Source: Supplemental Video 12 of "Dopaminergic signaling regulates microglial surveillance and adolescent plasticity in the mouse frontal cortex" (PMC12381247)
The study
The authors image microglia and dopamine axons repeatedly through a chronic cranial window over the M2 frontal cortex of awake, head-fixed mice. They test whether microglia respond to running, to light stimulation of dopamine axons and to receptor drugs, in adolescent and adult animals.

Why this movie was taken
It is the unstimulated condition for the adult experiments, to be compared with light stimulation alone and with stimulation plus a D2 receptor blocker in the same animals. Mice are Cx3cr1-GFP crossed to Th-Cre, about P70-P100. GFP labels microglia, shown here in greyscale; the tdTomato-labelled dopamine axons are not shown. Single panel, two-photon imaging, each frame a 10 µm maximum-intensity projection, one frame per minute from 0 to 10 min (clock printed). Scale bar 20 µm. The paper measures "surveillance": the share of the field covered by microglia when all time points are collapsed together.

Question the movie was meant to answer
What do microglia and their processes do over 10 min in adult frontal cortex without stimulation, and how much of the tissue do they cover?

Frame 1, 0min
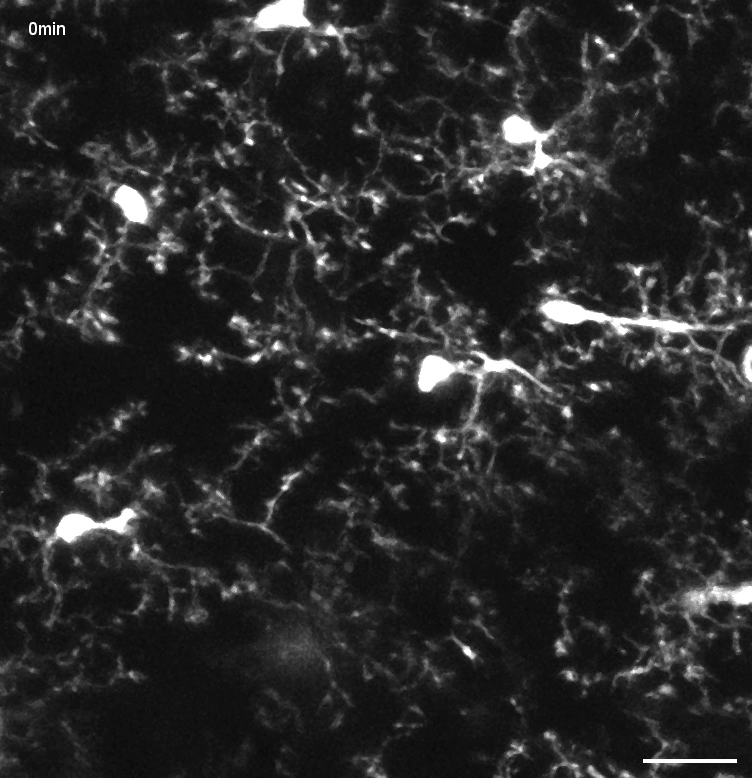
Microglia, the brain's resident immune cells, tile adult frontal cortex as separate, highly branched cells, and here Cx3cr1-GFP fills their cytoplasm so that both somata and fine processes show. In other two-photon work, somata stay put for hours while process tips extend and retract over minutes, probably through actin turnover. Resting surveillance depends on the THIK-1 potassium channel that sets membrane potential, but not on P2Y12, the receptor that steers processes to damage (PMC5783715). Brain state matters too: microglia survey less area awake than asleep, through locus coeruleus noradrenaline (PMC10746140). This movie asks how much tissue that turnover samples when dopamine axons are not stimulated, giving the adult baseline for light stimulation and D2 blockade.

At time zero the cells look homeostatic: about eight compact somata sit apart from one another, each giving off a few primary branches that divide into thin twigs with small, bulbous or tufted ends. No processes converge on a common point and no soma looks amoeboid, so there is no sign of injury or window-induced activation. One cell is polarised, sending a thick, straight trunk from an elongated soma, perhaps along a capillary, though vessels are unlabelled. The arbors leave dark gaps, which probably hold neuronal bodies, vessels and neuropil not occupied at this instant; some may be served by branches outside the 10 µm slab. Surveillance will depend on how far tips move into them.

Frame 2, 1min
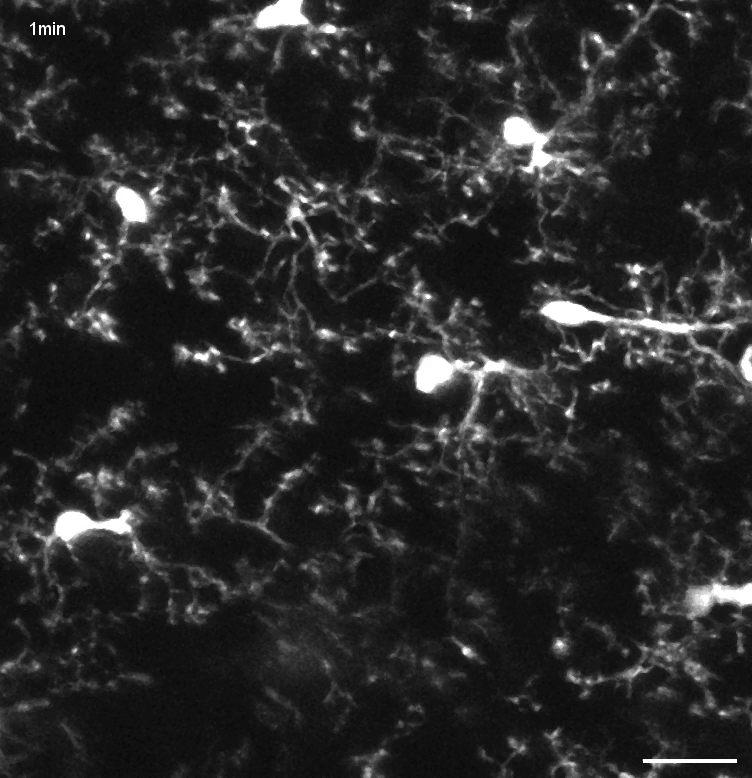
The microglia are remodelling their finest branches while holding their territories: every soma and most primary branches keep their places, but many terminal twigs and tufts have changed shape within a minute. That fits fast, probably actin-driven turnover at the tips on a stable scaffold.

The largest difference is in the central cell, whose thick, curved side branch, roughly 10 µm long, is gone, with a spray of thin twigs visible in its place. Retraction is possible but would be fast, since tips in other cortical imaging usually move a few micrometres per minute. A small depth shift in the awake brain is at least as likely: the same cell's soma outline changes too, and a twig below the upper-right cell now shows its connecting stalk where only its end was visible before.

The dark gap between these cells stays almost empty, and no tips converge on a target, so nothing suggests a directed response.

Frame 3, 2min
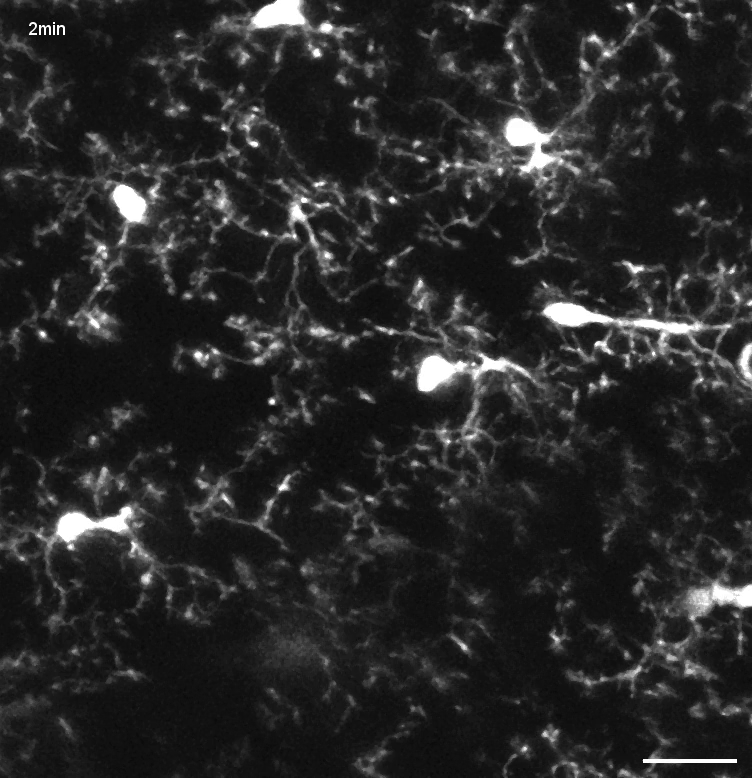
The microglia keep reshaping their terminal twigs on a stationary framework, with no net shift of any arbor. The central cell's curved side branch is partly back: its near part is thick again along the same course, but its far end stays faint. A quick return along an unchanged path makes a depth shift in the awake brain more likely than retraction and regrowth of so thick a process, although the incomplete recovery leaves some real remodelling possible.

Finer changes are better candidates for real motility. Below the upper-right cell, the descending branch keeps its stalk while its tufted end becomes a clearer fork, one arm ending in a small bulb. Along the polarised cell's trunk, the knobbed tip of one upper twig has become flatter and more tapered. Such local gain and loss would let a cell sample nearby neuropil without moving its soma, though depth changes could contribute here too.

The gap between these cells remains largely unvisited, and tips still show no shared direction.

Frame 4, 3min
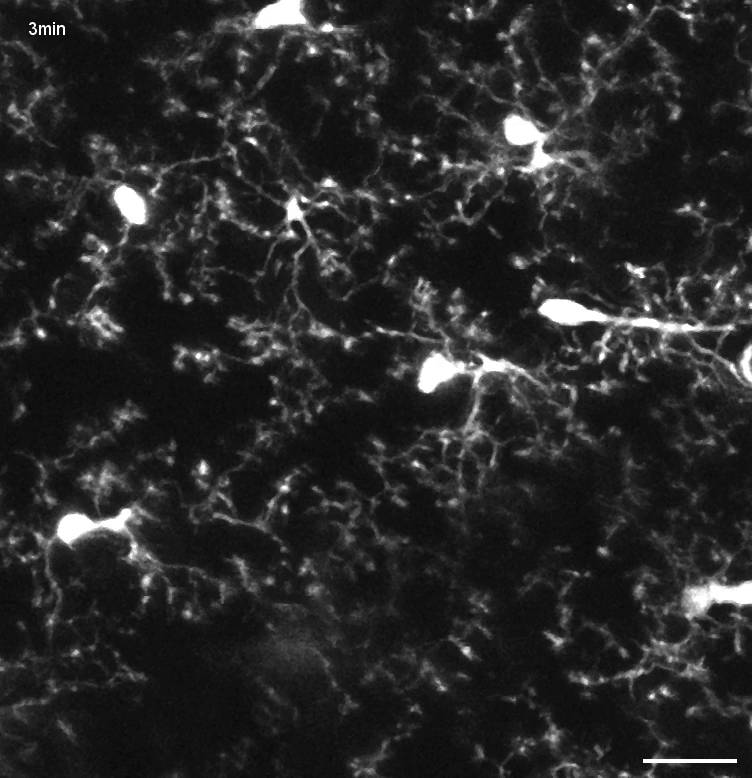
The microglia keep turning over their terminal twigs within fixed territories, with somata and main trunks in place. The busiest zone is beneath the polarised cell's trunk, where the fine lattice of twigs has become a row of separate, stubby, bulb-ended ones. On the opposite side, the flattened tip noted last time is compact and knobbed again. Such reshaping over a few micrometres probably reflects local actin assembly and collapse, resampling the same neuropil rather than pushing into new tissue.

Depth still complicates this. The central cell's curved branch has thinned again and its soma outline has become irregular, much as at 1 min, which supports a recurring shift in imaging plane. The fading stalk below the upper-right cell, whose end now appears as separate bulbs, may have the same cause, so I would not call it retraction.

Twigs of the central and polarised cells come close without obvious intermingling, consistent with the tiling known for microglia. The gap above them stays largely empty.

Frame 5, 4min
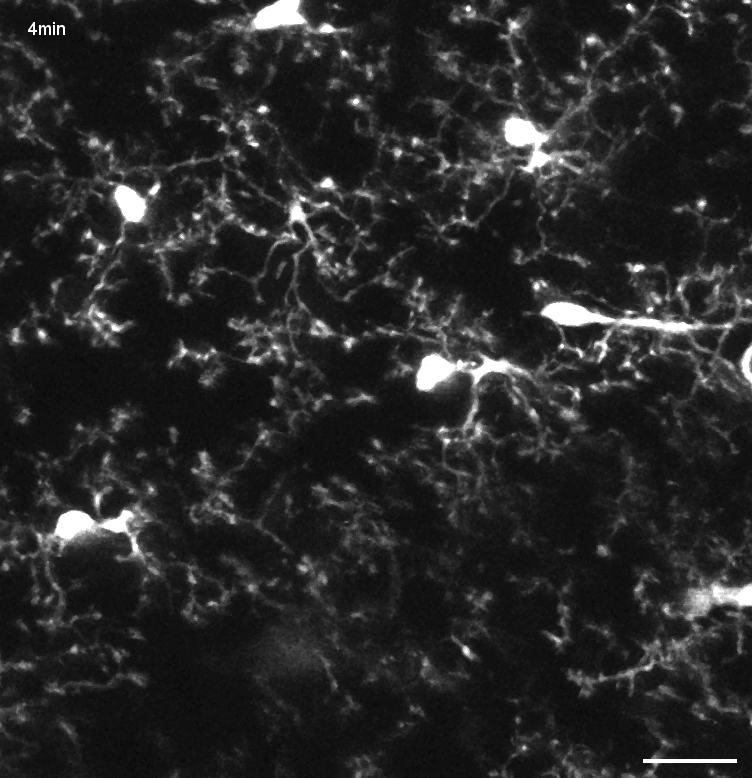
The microglia keep reworking their terminal tufts while somata and main trunks hold their places, so sampling remains local. The best candidates for real motility are tips whose neighbours look unchanged. Below the left-hand cell, a rounded tuft has opened into finger-like twigs, one pointing sideways. Nearby, a row of bulbs at the end of a thin stalk has become a smoother, forked tip. Actin-driven extension and collapse probably underlie both.

Several larger changes look like depth shifts. The small-bodied cell's descending side branch is now traceable to its tuft, while a thick forked branch between the lower-left and central cells has faded to a faint line along the same course. The central cell's soma is compact again, and the near half of its curved branch is thick, though the far half remains faint. The thin stalk below the upper-right cell is continuous, so it had not retracted.

The larger gaps between arbors stay mostly empty, and tips show no common direction, as expected for undirected baseline surveillance.

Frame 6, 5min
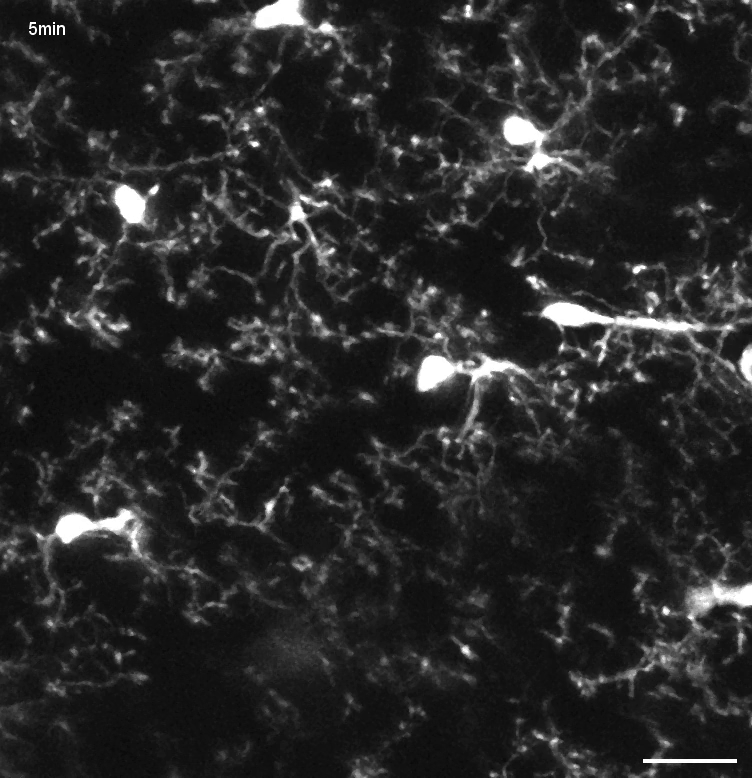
The microglia continue local, undirected sampling: terminal twigs change shape over a few micrometres while somata and primary branches hold their places. The forked branch between the lower-left and central cells is bright again along the course where it had faded, which points to a depth shift for the fading itself. The arm has nevertheless changed: its brightest swelling now sits about 4 µm from the fork, whereas at 3 min it lay about 9 µm out, and the part beyond is thinner. Cytoplasm may be gathering toward the fork as the arm begins to withdraw, though one frame cannot settle this.

Tips on scaffolds that look unchanged also suggest motility. Below the left-hand cell, the finger-like twigs have become fewer, thicker lobes. Farther toward the central cell, a rounded tuft that hung apart from its branch now joins it by a short stalk, and above the lower-left cell a small isolated bulb has become a forked twig. Local actin remodelling probably drives these changes, though a small change in plane could add to them.

The wide gap between the left-hand and lower-left cells remains almost empty, so five minutes of turnover has mostly resampled tissue beside existing branches.

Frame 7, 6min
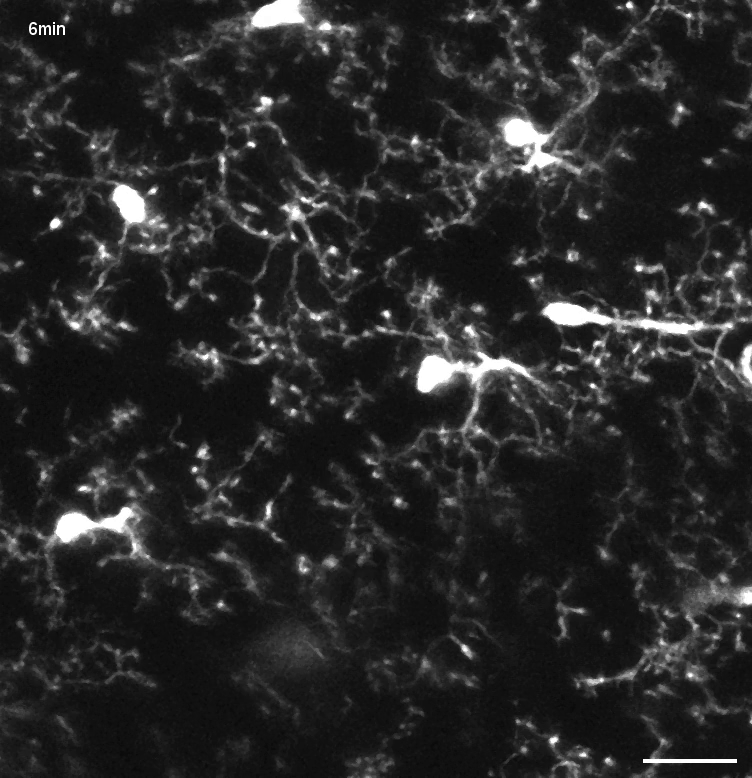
The microglia keep their somata and main trunks in place, but much of this minute's apparent change is probably a new slice through the same arbors. The lower-right and small-bodied somata dim together, the lower-right one to about half its brightness, and the field as a whole changes more than in any earlier minute. The central cell's descending branch also resolves from a hazy tuft into a sharp, arching set of daughter branches. Growing that whole network in a minute is unlikely; a depth shift, perhaps with slight tilt, explains these changes. The stalk below the upper-right cell grows fainter but can still be traced.

The forked branch between the lower-left and central cells behaves differently. Its swelling persists about 3.5 µm from the fork, slightly closer than before, and the arm beyond it has thinned further. That continues the inward trend and makes withdrawal of the arm more likely.

Smaller changes may be genuine tip turnover. Under the polarised cell's trunk, stubby twigs have rearranged into a mesh of short links and bulbs, and a detached-looking twig above the lower-right cell now shows a side arm, which plane shift could also produce.

The wide gaps remain mostly empty, and tips converge on no target.

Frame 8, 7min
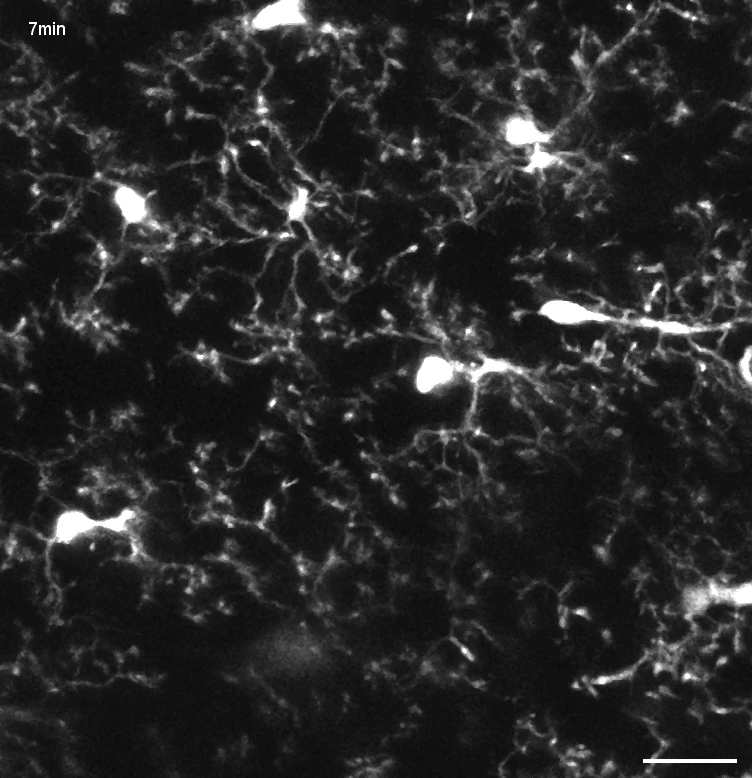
The microglia still hold their territories, and the focal plane has probably shifted again. The small-bodied and lower-right somata brighten together, and long thin branches appear between the small-bodied and top cells. Meanwhile the central cell's main branch thins and some of its arching daughters fade, and the upper-right cell's stalk is lost from view. Gains and losses this widespread fit a new slice through stable arbors better than coordinated growth and retraction.

The polarised cell offers a better candidate for real motility. The twig at its blunt pole, a thin stub reaching about 4 µm at 4-5 min and only a detached spot at 6 min, now has a tufted end about 6 µm from the soma, so it has probably lengthened. Beneath the trunk, the mesh has become discrete curled twigs, one looking like a small loop; this could be a cup-like tip or overlapping twigs, and no engulfed target is visible.

Two other branches hint at withdrawal. The fork arm near the lower-left cell now ends about 5.5 µm from its fork, with a small Y-shaped piece left beyond. A process of the lower-right cell brightens and thickens along its outer part while its tip breaks into bulbs.

The large gaps remain mostly empty, and tips share no direction.

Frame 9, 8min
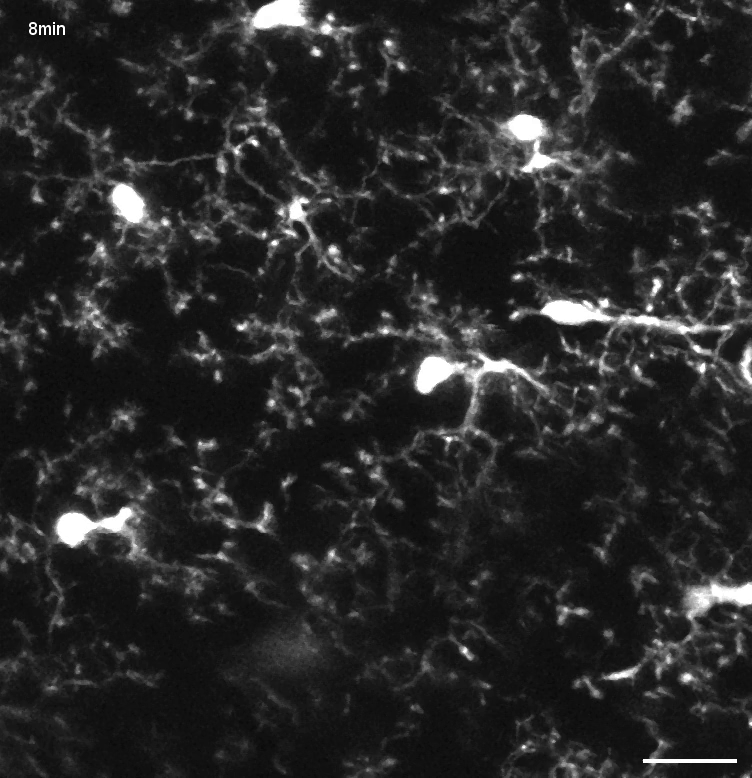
The microglia keep their arbors in place while some branches change in ways consistent with real extension and withdrawal. The lower-right cell's thickened process has pulled back: its continuous bright part ends about 4 µm closer to its side-twig branch point than a minute ago, leaving detached bulbs along the old course. Near the lower-left cell, the swelling on the fork arm has moved in to about 2.3 µm from the fork. Cytoplasm gathering in a shortening branch would explain both, although neither shows what triggers it.

The twig at the polarised cell's blunt pole advances instead. Its stalk is thicker, its tip is a rounder bulb, and it now reaches more than 7 µm from the soma. The small loop beneath the trunk is no longer distinct, so it gives no support for a lasting phagocytic cup.

Sampling depth still varies. The upper-right cell's stalk is continuous again, the central cell's curved branch is thick and sharp, and the small-bodied cell's soma dims, while the upper-right soma loses its tapered side and a long process between the small-bodied and central cells breaks into faint spots. The field as a whole does not return to an earlier pattern, so turnover continues beneath these shifts.

The dark gap beside these cells remains mostly unvisited.

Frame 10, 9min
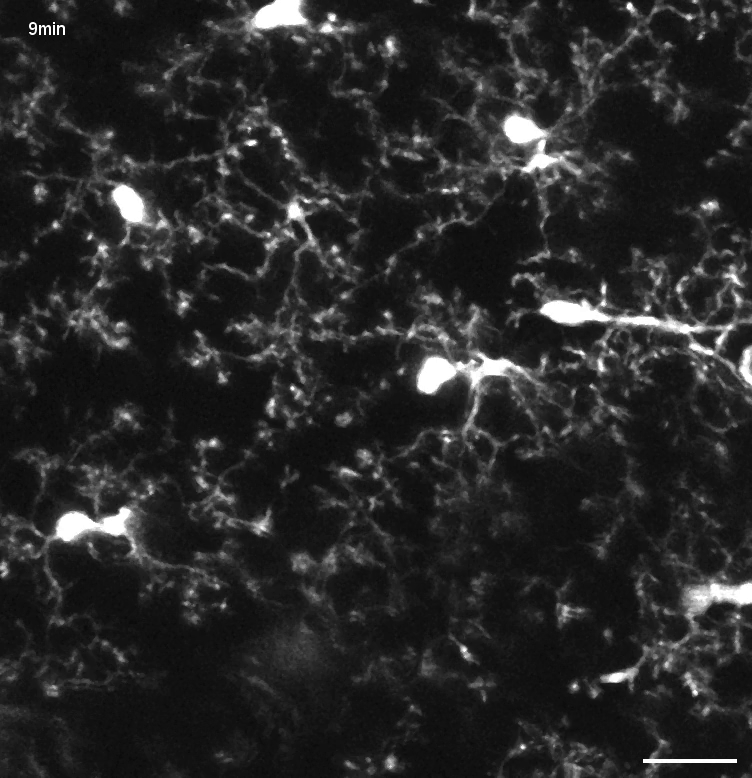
The microglia keep probing locally from fixed somata and trunks, most visibly around the polarised cell. The twig at its blunt pole still reaches about 8 µm, but has lost its round bulb and ends in a faint, claw-like fork. Just above, an isolated bulb has become a hooked twig, and a short, bulb-tipped spike stands on the trunk side of the soma where only a low knob lay before. Actin-driven splitting and extension of tips would explain such changes, though the blunt-pole stalk has also faded, so some of it may have left the slab.

Other branches have shortened. Near the lower-left cell, the swelling that was moving down the fork arm has merged with the fork itself, leaving a stub under 4 µm long. Its stepwise passage over several frames is better evidence of withdrawal than any single disappearance. The lower-right cell's withdrawn process holds its length but is thicker.

Depth still fluctuates: the central cell's curved branch blurs, while the upper-right soma regains its taper, absent only at 8 min, and its long process toward the small-bodied cell is continuous again along the course of last minute's faint spots. That process had therefore not retracted.

The gap between the upper-right and central cells stays largely empty, and new tips point in different directions.

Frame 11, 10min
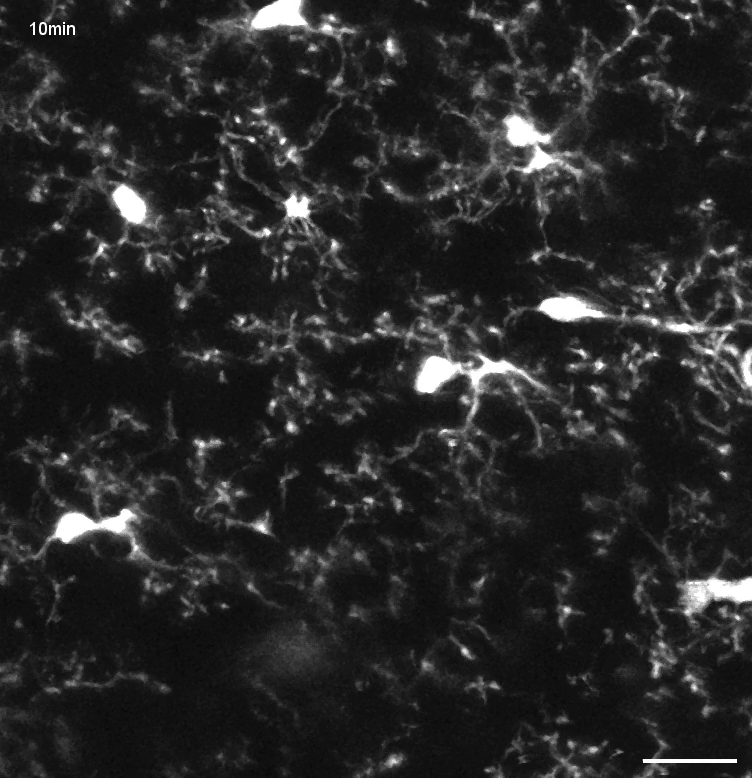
After ten minutes the microglia occupy the same territories, with somata in place and no arbor having advanced into a neighbour's. The last interval brings the largest one-minute change of the movie, much of it probably a plane shift. The small-bodied cell's soma is a bright, compact star with a fringe of short twigs where longer branches descended. The central cell's curved branch is sharp beside a more distinct arching one, while the polarised cell's trunk thins and many twigs beneath it lose their visible links. The lower-right cell's thick, shortened process is gone except for a faint blur, so its final loss may be a change of slab rather than further withdrawal.

Some tip changes fit earlier trends. The blunt-pole twig's claw-like fork is now a smooth hook about 8 µm out, and near the lower-left cell the fork remains swollen with only a stub of its former arm. The upper-right cell's stalk ends in a clearer sideways arm. The hooked twig and trunk-side spike of 9 min are gone or much reduced, so they were transient or left the slab.

Baseline surveillance thus combines repeated, undirected extension and withdrawal near existing branches, leaving the cores of the larger gaps unvisited. Collapsing all time points would add branches revealed by depth shifts, so measured coverage may exceed what motility alone achieved.

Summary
Microglia combine a stable body plan with fast-changing tips. Each soma anchors a territory, its primary branches form a scaffold, and terminal twigs sample nearby neuropil, probably through actin turnover. At 0 min about eight ramified cells tile this adult cortex with no sign of injury. All recognised somata and most trunks hold position through 10 min, and tips never converge on a target.

The clearest candidates for real motility are changes that progress over several frames. On a forked branch near the lower-left cell, a swelling moves from about 4 µm out (5 min) into the fork (9 min) as the arm shortens from about 6 to 3 µm. A twig at the polarised cell's blunt pole, a 4 µm stub at 4-5 min, reaches about 6 µm at 7 min and 8 µm at 8-10 min while its tip changes shape. A lower-right process also pulls back about 4 µm between 7 and 8 min. A tuft below the left-hand cell opens into finger-like twigs (4 min) that become thicker lobes (5 min).

Other changes, such as the far part of the central cell's curved branch fading at 1 min and partly returning at 2 min, more likely reflect depth shifts in the awake brain. Field-wide jumps occur at 6 and 10 min, when separate somata dim or brighten together.

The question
The movie answers the question for one field. Unstimulated adult microglia keep their somata and main branches in place while twigs extend, withdraw and reshape without shared direction. Comparing 0, 5 and 10 min shows the stable scaffold; 3-5 and 5-10 min best show tip turnover.

Coverage can only be estimated, because it depends on the brightness cut-off. At a middle setting, microglia cover about 16% of the field at any instant and 37% when all times are collapsed; other settings gave 9 to 25% and 29 to 55%. Ten minutes thus roughly doubles the area touched. Half of the added area lies within about 1 µm of where microglia were at 0 min and 95% within about 4-5 µm, so new tissue is gained mostly beside existing branches. Collapsing frames also counts branches brought in by depth shifts, so motility-driven coverage could be lower. One field cannot show whether dopamine changes surveillance; the paper's stimulated adult example shows different cells.

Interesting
1. The gap between the upper-right, central and polarised cells keeps an empty core: a disc about 13-17 µm across fits in it at each minute, and about 12 µm is never entered. The gap between the left-hand and lower-left cells narrows from over 20 to about 14 µm by 8 min, then reopens. These cores may hold neuronal somata or vessels, or be served from outside the slab. I am confident that they persist, but not of their content. Neuronal, nuclear and vessel labels with a deeper stack would identify it.

2. The polarised cell keeps its straight trunk, whose branches pass either side of a bright, dark-centred rim at the field edge. This could be a perivascular contact, but the rim may simply be another Cx3cr1-GFP cell cut by the edge. Confidence is low. Intravenous dextran and a shifted field would test it.

3. The fork arm shortens while the blunt-pole twig lengthens, and each keeps its direction for several minutes. Gradual withdrawal with cytoplasm pooling toward the branch point may be one way unneeded branches are dismantled. Confidence is moderate for the movements and low for the mechanism. Faster volumetric imaging with a depth-reference label, then an actin reporter, would separate motility from plane shift.

